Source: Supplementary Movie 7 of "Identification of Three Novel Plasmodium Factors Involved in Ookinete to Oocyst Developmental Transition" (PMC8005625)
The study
The authors disrupt three little-known genes, one at a time, in the rodent malaria parasite Plasmodium berghei and follow the mutants through development in the mosquito. The ookinete is the crescent-shaped motile stage that crosses the mosquito midgut wall.

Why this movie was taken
It belongs to a motility assay comparing the parental line c507 with the knockouts. Here the parasites are Δc22, with most of the PIMMS22 coding region replaced by a drug-resistance cassette. Ookinetes from a 24 h in vitro culture were mixed with Matrigel and left to set on a slide for 30 min at room temperature. Single grey transmitted-light panel; the line carries GFP, but no fluorescence is shown. The other cells in view are not identified by the paper. No clock or scale bar. Timing is uncertain: the methods give one frame every 5 s for 10 min, the legend 20 frames per second for 2 min; the file has 121 frames.

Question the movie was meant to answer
Do ookinetes lacking PIMMS22 move in Matrigel, and if so, how and how fast?

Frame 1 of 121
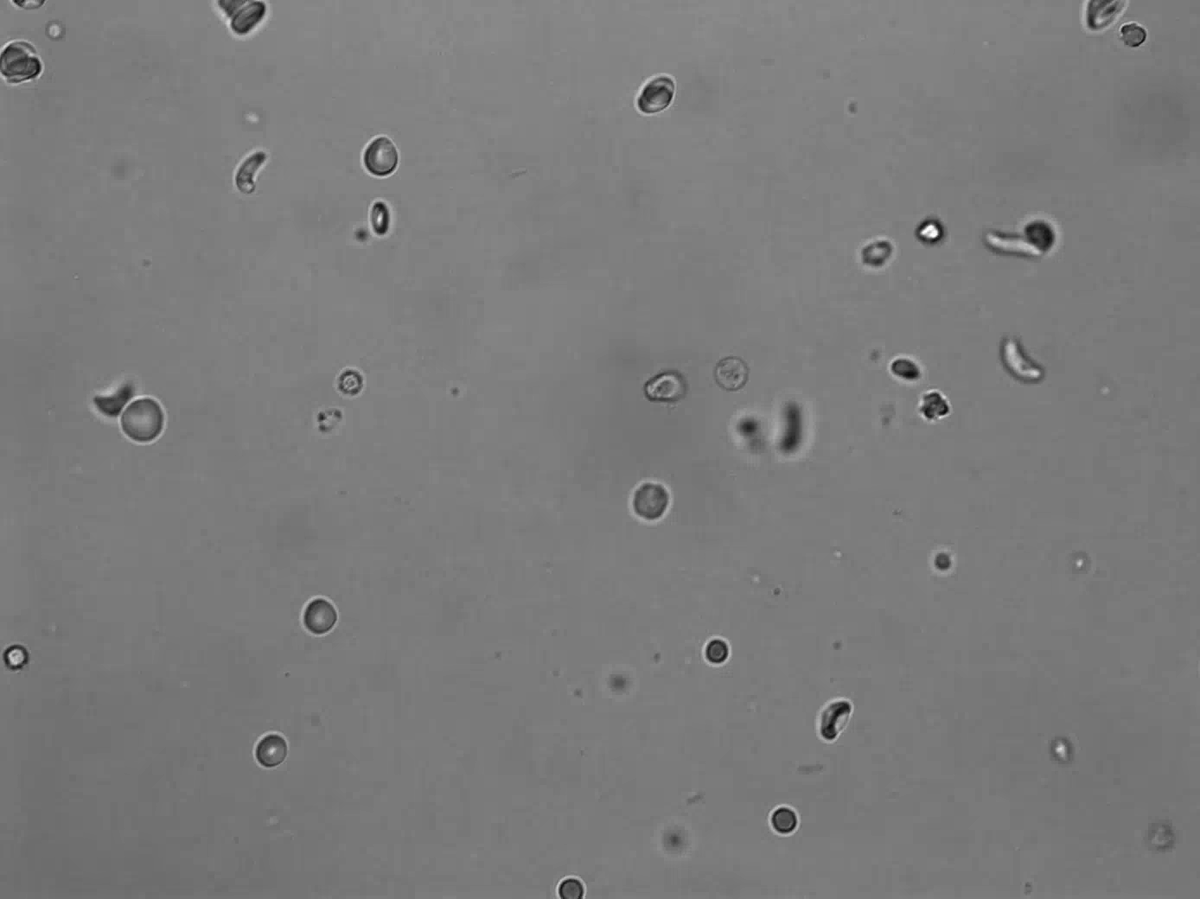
The Δc22 ookinetes have reached a recognisable motile form without intact PIMMS22: several crescent or banana-shaped cells lie scattered through the gel, including one lying free and two touching rounder cells, and a blurred elongated body is probably another at a different depth. At least some mutants have therefore elongated from the round zygote, so any motility defect need not come from a failure to build the cell.

In *Plasmodium* ookinetes generally, the curved shape is held by microtubules beneath the pellicle. Micronemes at the apical end release adhesins such as CTRP, and an actin-myosin motor anchored in the inner membrane complex pulls these rearward, driving the cell forward without cilia or shape-changing protrusions. In the mosquito this gliding carries the parasite across the midgut wall. Matrigel stands in for extracellular matrix and gives a three-dimensional substrate, in which normal ookinetes typically follow corkscrew paths.

The rounder cells are probably red blood cells, some distorted, with unconverted parasite stages possibly among them. Embedded in the same gel, they can serve as passive references: shared displacement would mean drift, while a crescent advancing past them would mean gliding. One frame cannot show whether any ookinete is moving; the test is whether the motor and adhesion system works without PIMMS22.

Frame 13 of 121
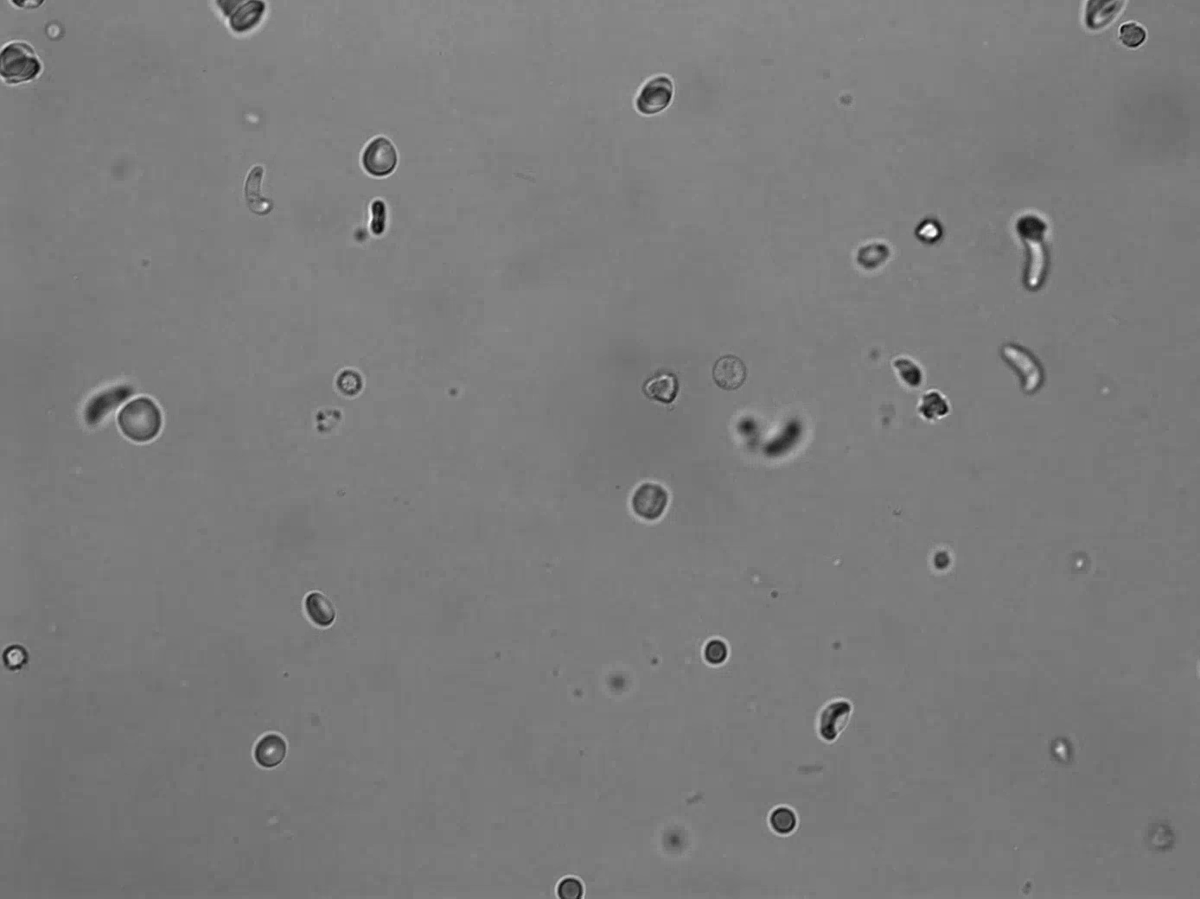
Several Δc22 ookinetes are moving actively, so the gliding machinery works without intact PIMMS22, at least in these cells. The clearest one slides past the dark cell it touches: its trailing end shortens on one side as its leading end lengthens on the other, until it has turned a sharp corner and advanced about two-thirds of a body length. The bend stays beside that cell while the body feeds through it, as expected if the adhesins hold and the motor drives the cell along a path, with a pellicle flexible enough to follow.

The free crescent flips its curvature by passing through a straighter profile, probably rolling about its long axis, but it barely advances. Another ookinete moves forward while changing focus, and two more reorient. Most neighbouring cells shift only slightly, although a few red-cell-like bodies tilt, so rotation alone is weaker evidence.

At 5 s per frame, the turning cell covers roughly 7 µm in a minute, assuming a typical body length, close to the 6–7 µm/min reported for normal ookinetes in Matrigel (PMC3402405, PMC4286792).

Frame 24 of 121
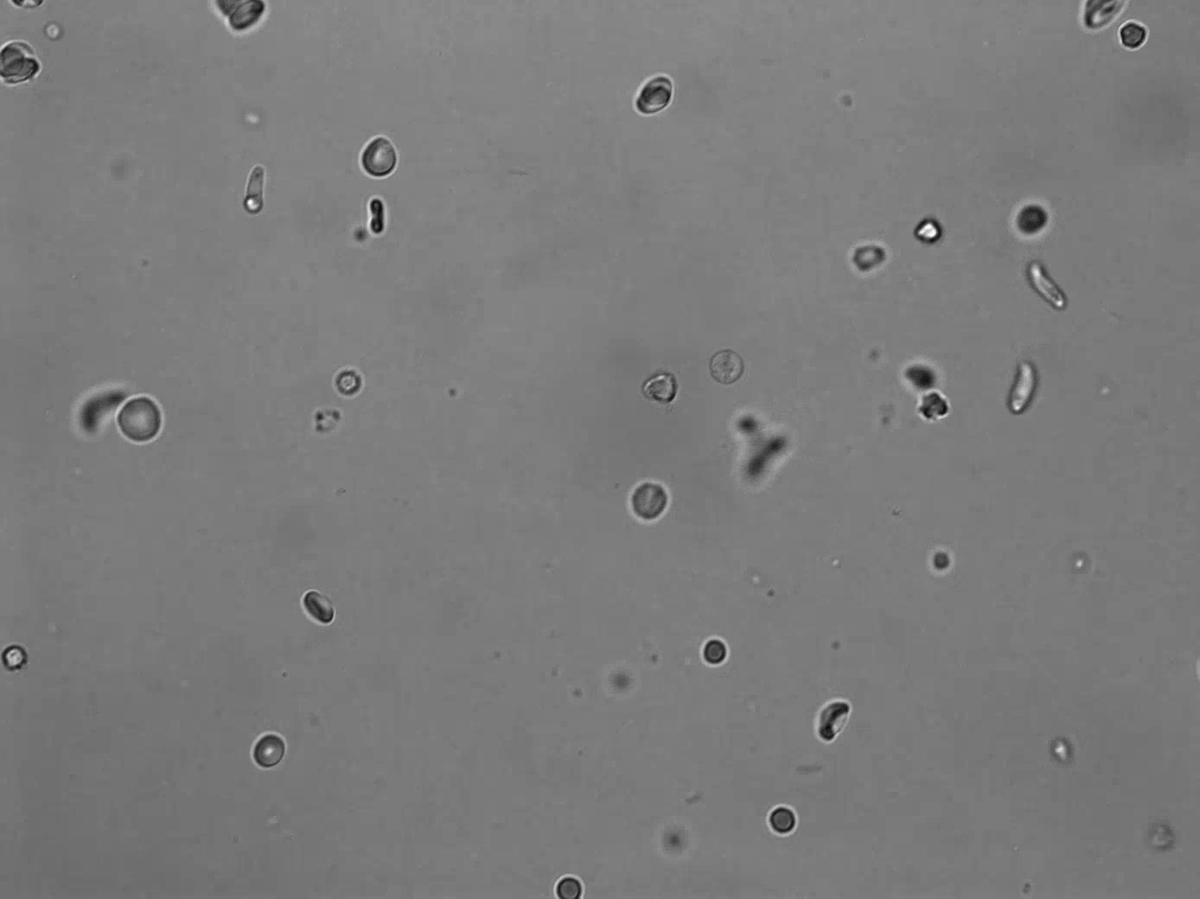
The leading Δc22 ookinete has now left the dark cell it was squeezing past, so its motor and adhesins produce sustained travel. It clears that cell by a visible gap while its crescent straightens, curves the opposite way, then straightens again and swings to a new heading. A rigid crescent rolling about its long axis as it advances would look like this, the signature of the corkscrew path normal ookinetes take in Matrigel. The dark cell shifts back from the parasite and rounds up; it may have been nudged or deformed, but it still changes outline once contact has ended, so the parasite need not be the cause.

The free crescent nearby also advances, by about a third of a body length, while turning along a curved path. The out-of-focus ookinete beside a small body swings and moves away as well. Most surrounding cells barely shift, which argues against drift.

The lead parasite's net progress is a little under half a body length, roughly 5 µm/min if frames are 5 s apart and its length is typical. A slender cell away from this group changes profile without advancing, so displacement varies between cells.

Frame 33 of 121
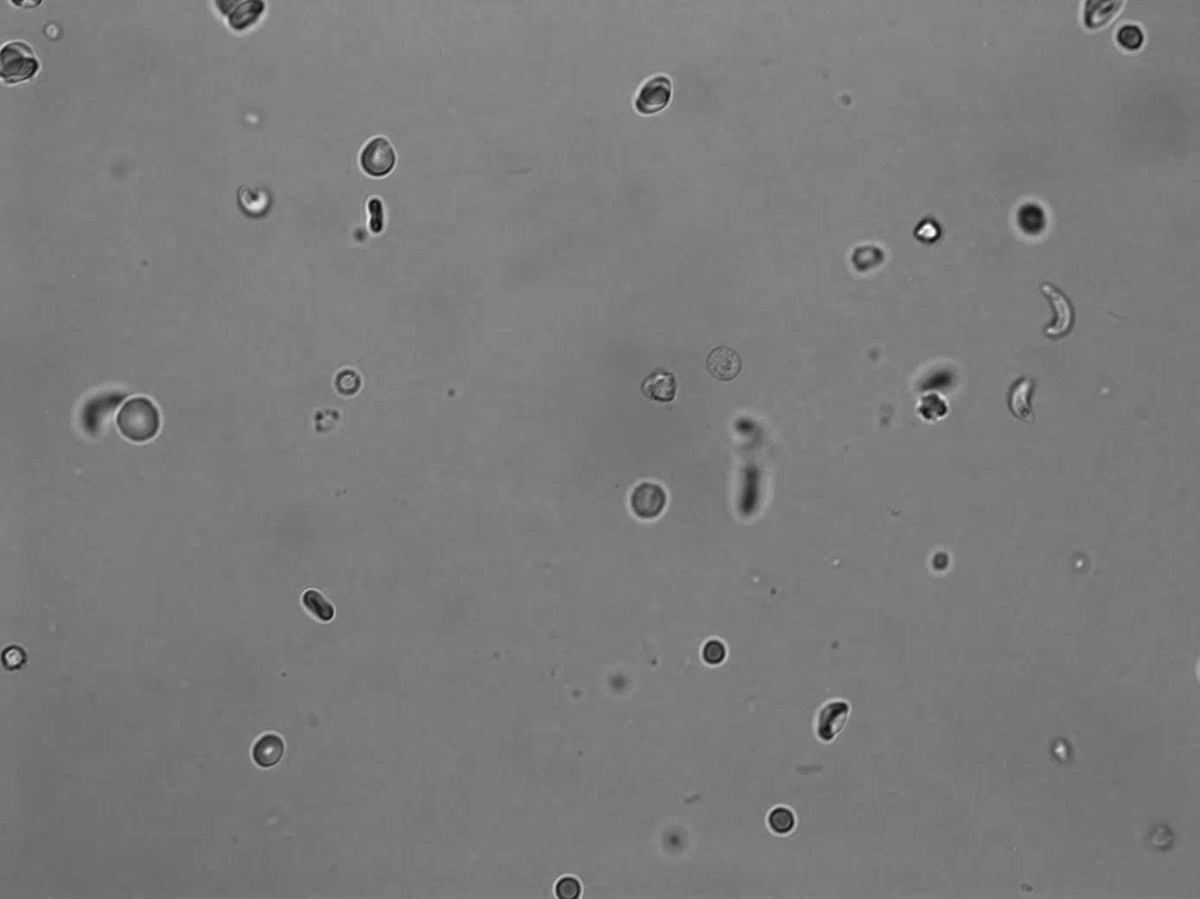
The Δc22 ookinetes keep gliding in three dimensions, so their motor activity is sustained without intact PIMMS22. The lead parasite moves farther from the dark cell while its nearly straight profile opens into a strong crescent, its front end hooking round. A fixed curve rolling into view during forward travel would explain this, as would some active bending. It covers about half a body length, roughly 7 µm/min at 5 s per frame and typical length, close to its earlier pace.

The out-of-focus ookinete swings its axis and slides away from the small body it lay beside, while neighbouring cells stay almost fixed. The free crescent reverses its curvature again but gains only about a quarter of a length, so much of its motion is probably rolling.

The slender cell away from this group shortens into a compact C, probably an ookinete tipping into depth; its earlier lack of sideways advance therefore need not mean it is immotile. A blurred body near the distorted cell lengthens and turns, possibly another ookinete tilting into the plane.

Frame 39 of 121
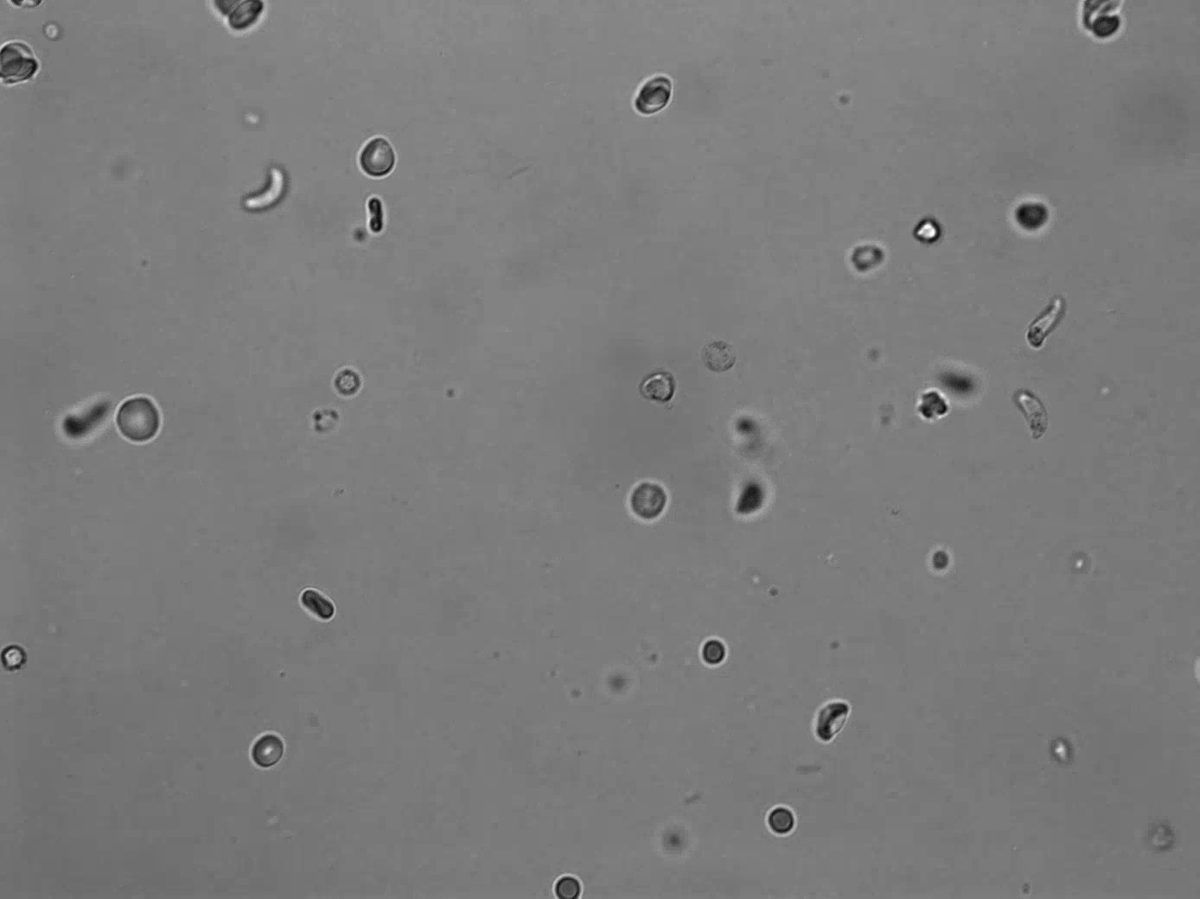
The Δc22 ookinetes go on gliding and rolling, and the cell that had shortened to a compact C now supports the depth explanation. It unfolds steadily into a full crescent and moves forward, as expected if a curved parasite swings back into the focal plane; its apparent pause was probably travel in depth. The opposite happens in the blurred ookinete below the small body, which foreshortens as it probably tips out of plane.

The lead parasite advances about a third of a body length, roughly 7 µm/min at 5 s per frame, while its crescent straightens. The nearby free crescent also creeps forward and again reverses its curvature through a straight profile. The blurred body by the distorted cell turns and slides past it, making an ookinete more likely.

Some round cells also change without a visible ookinete at their side. The dark cell becomes pointed and then broadens, a round cell near the field edge moves up against its neighbour, and a pale granular round cell starts to shift while most cells stay put. Round cells travel singly in the parental c507 recording too, so this is probably a feature of the preparation rather than of the mutant.

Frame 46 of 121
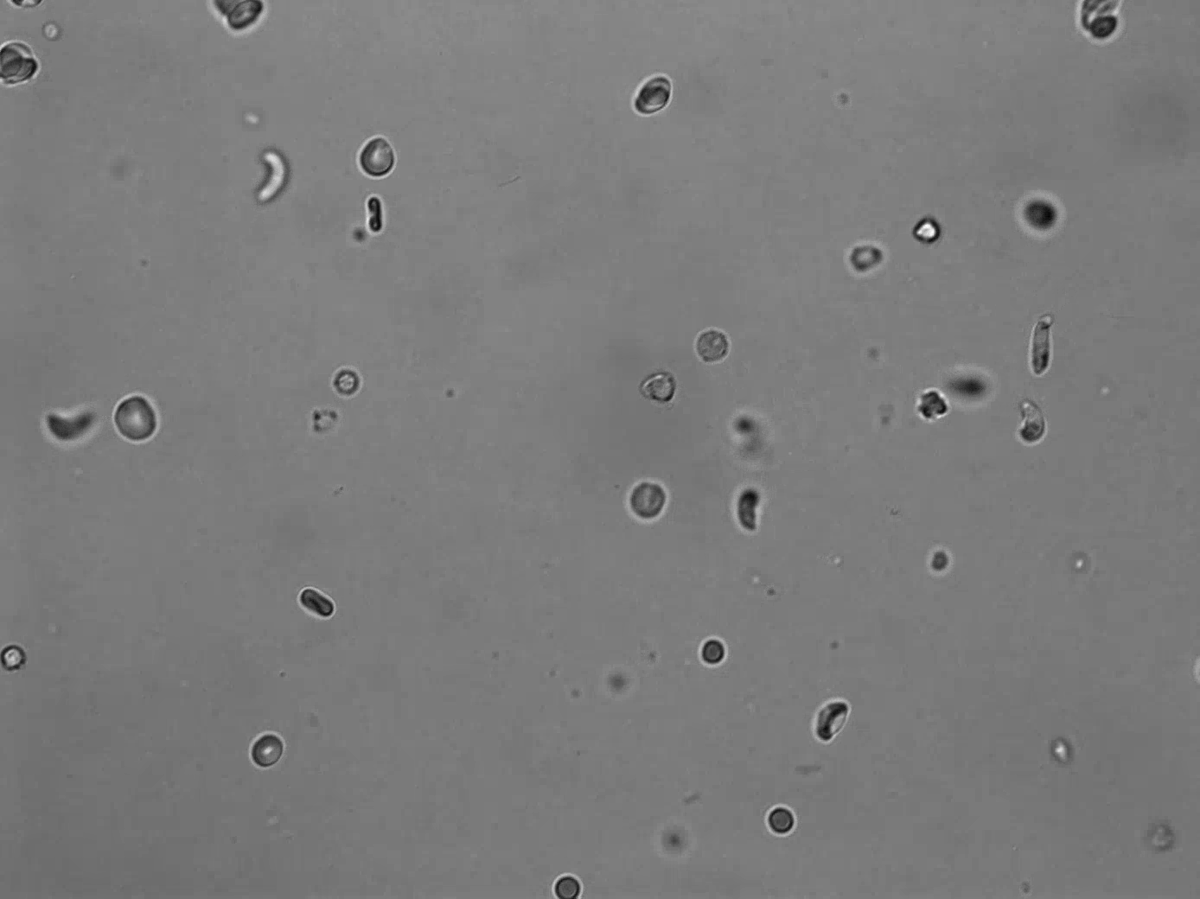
The lead Δc22 ookinete seems to feed its body through a narrow point in the gel. Its forward part fills out while a thin neck stays nearly in place and the piece behind it shrinks to a small knob, as expected if adhesin-gripped membrane is pulled rearward at a local constriction, probably a tight pore in the Matrigel. It gains about 0.4 body length, roughly 7 µm/min at 5 s per frame and typical length, so squeezing does not stall the motor. The free crescent compacts into a similar narrow-tailed, broad-fronted form with little progress.

The ookinete below the small body tips back into plane, sharpening into a bean. The C-shaped cell advances along its own arc, and the elongated body beside the large round cell slides away while opening into a crescent, supporting an ookinete identity.

The dark cell also shifts and defocuses without a visible neighbour; it may be an end-on ookinete rather than the red cell I assumed.

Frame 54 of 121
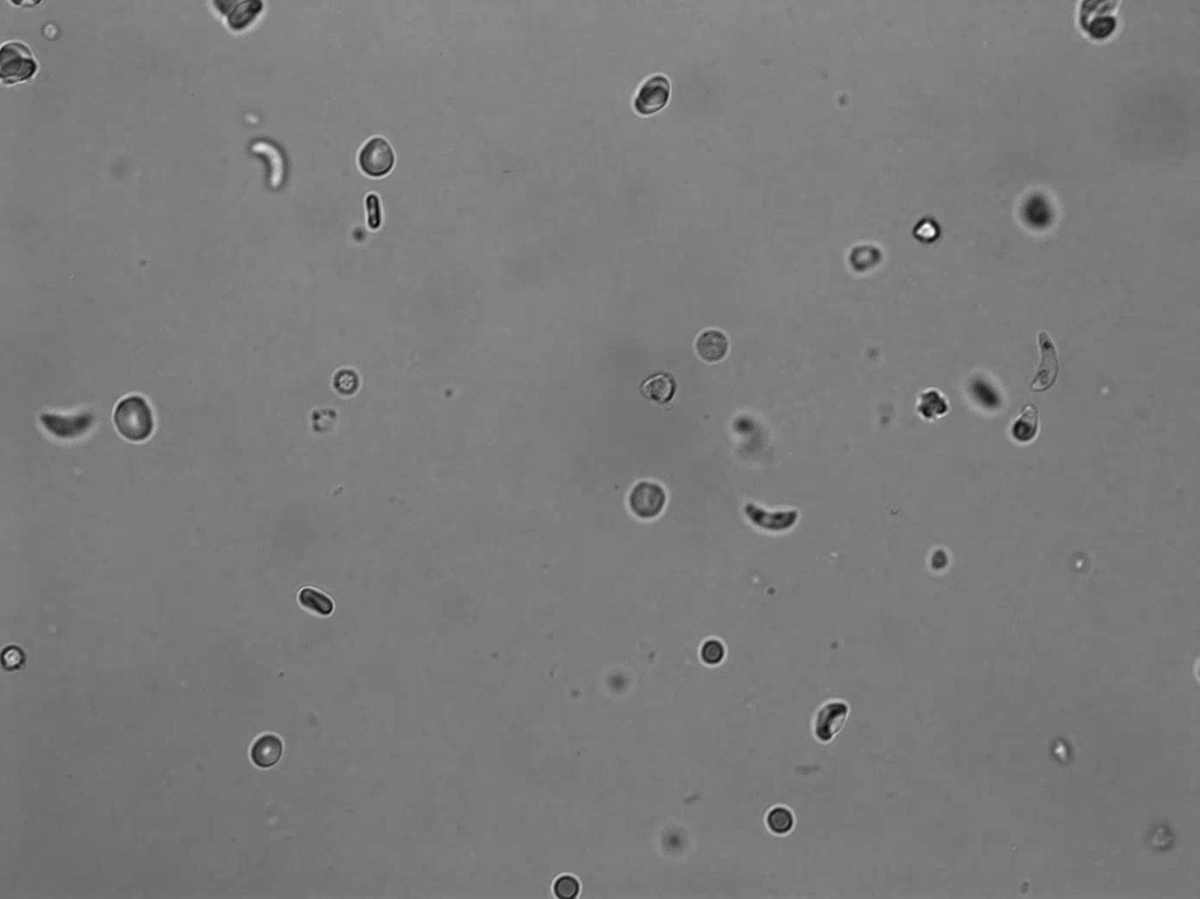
The lead Δc22 ookinete has brought its rear end through the narrow point, so the motor pulls the whole cell past it. The knob disappears into a tapered tail, which fits a local constriction, and the body then opens into a crescent. A dark spot just ahead of the tail, probably pigment, now travels with the cell. The parasite gains about 0.3 body length, roughly 5 µm/min at 5 s per frame and typical length, a little slower than before.

The ookinete below the small body turns hardest: one end sweeps through about a right angle while the other shifts far less, and its bean-like profile lengthens into a full crescent. It is probably gliding on a curved track while levelling into the focal plane. The C-shaped cell feeds its rear along its own arc, as a fixed curve would guide it, and the blurred ookinete slides away from the distorted cell as it swings.

The free crescent mainly pivots, keeping its narrow-tailed form, so progress remains uneven between mutants. The dark, blurred round cell changes outline but does not lengthen, so nothing yet shows it to be an ookinete.

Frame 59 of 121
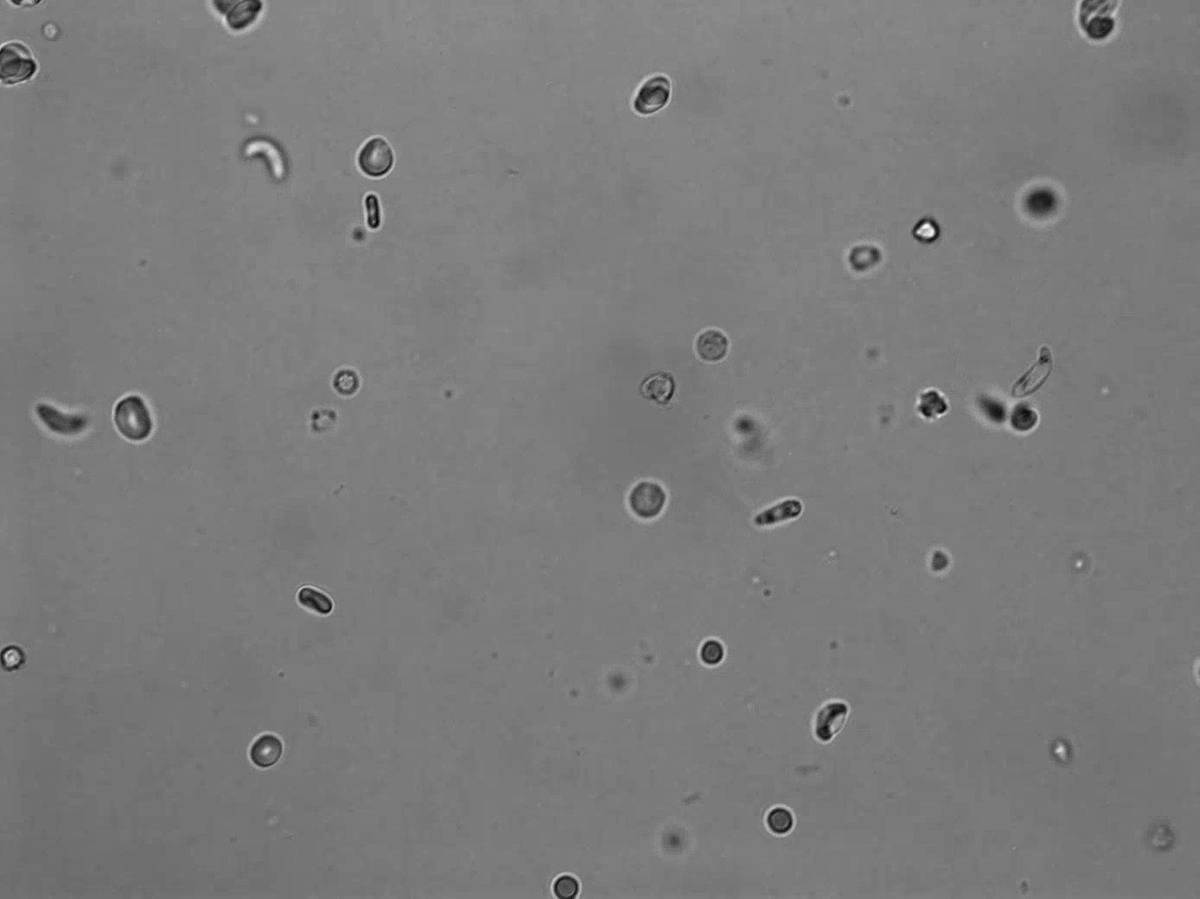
The Δc22 ookinetes keep combining forward glide with rolling, so each one's progress in the plane is uneven. The ookinete that had lain below the small body, now a dark-spotted crescent in mid-field, straightens into a rod and swings its heading, but gains under a fifth of a body length, as expected if its fixed curve is rolling out of view. The lead ookinete, now slender and close to the free crescent, also straightens, yet its rear follows forward by about a quarter length, roughly 6 µm/min at 5 s per frame and typical length.

The blurred ookinete continues away from the distorted cell until its end overlaps the free crescent. That crescent has meanwhile pulled in its narrow tail and become a compact dark disc, so it is an ookinete tipping end-on; differing focus means the overlap need not be contact. The isolated C-shaped ookinete hooks its front further round as its rear follows the arc.

The dark blurred cell shifts against still neighbours but keeps the same size, so it may be a round cell being moved rather than an ookinete seen end-on.

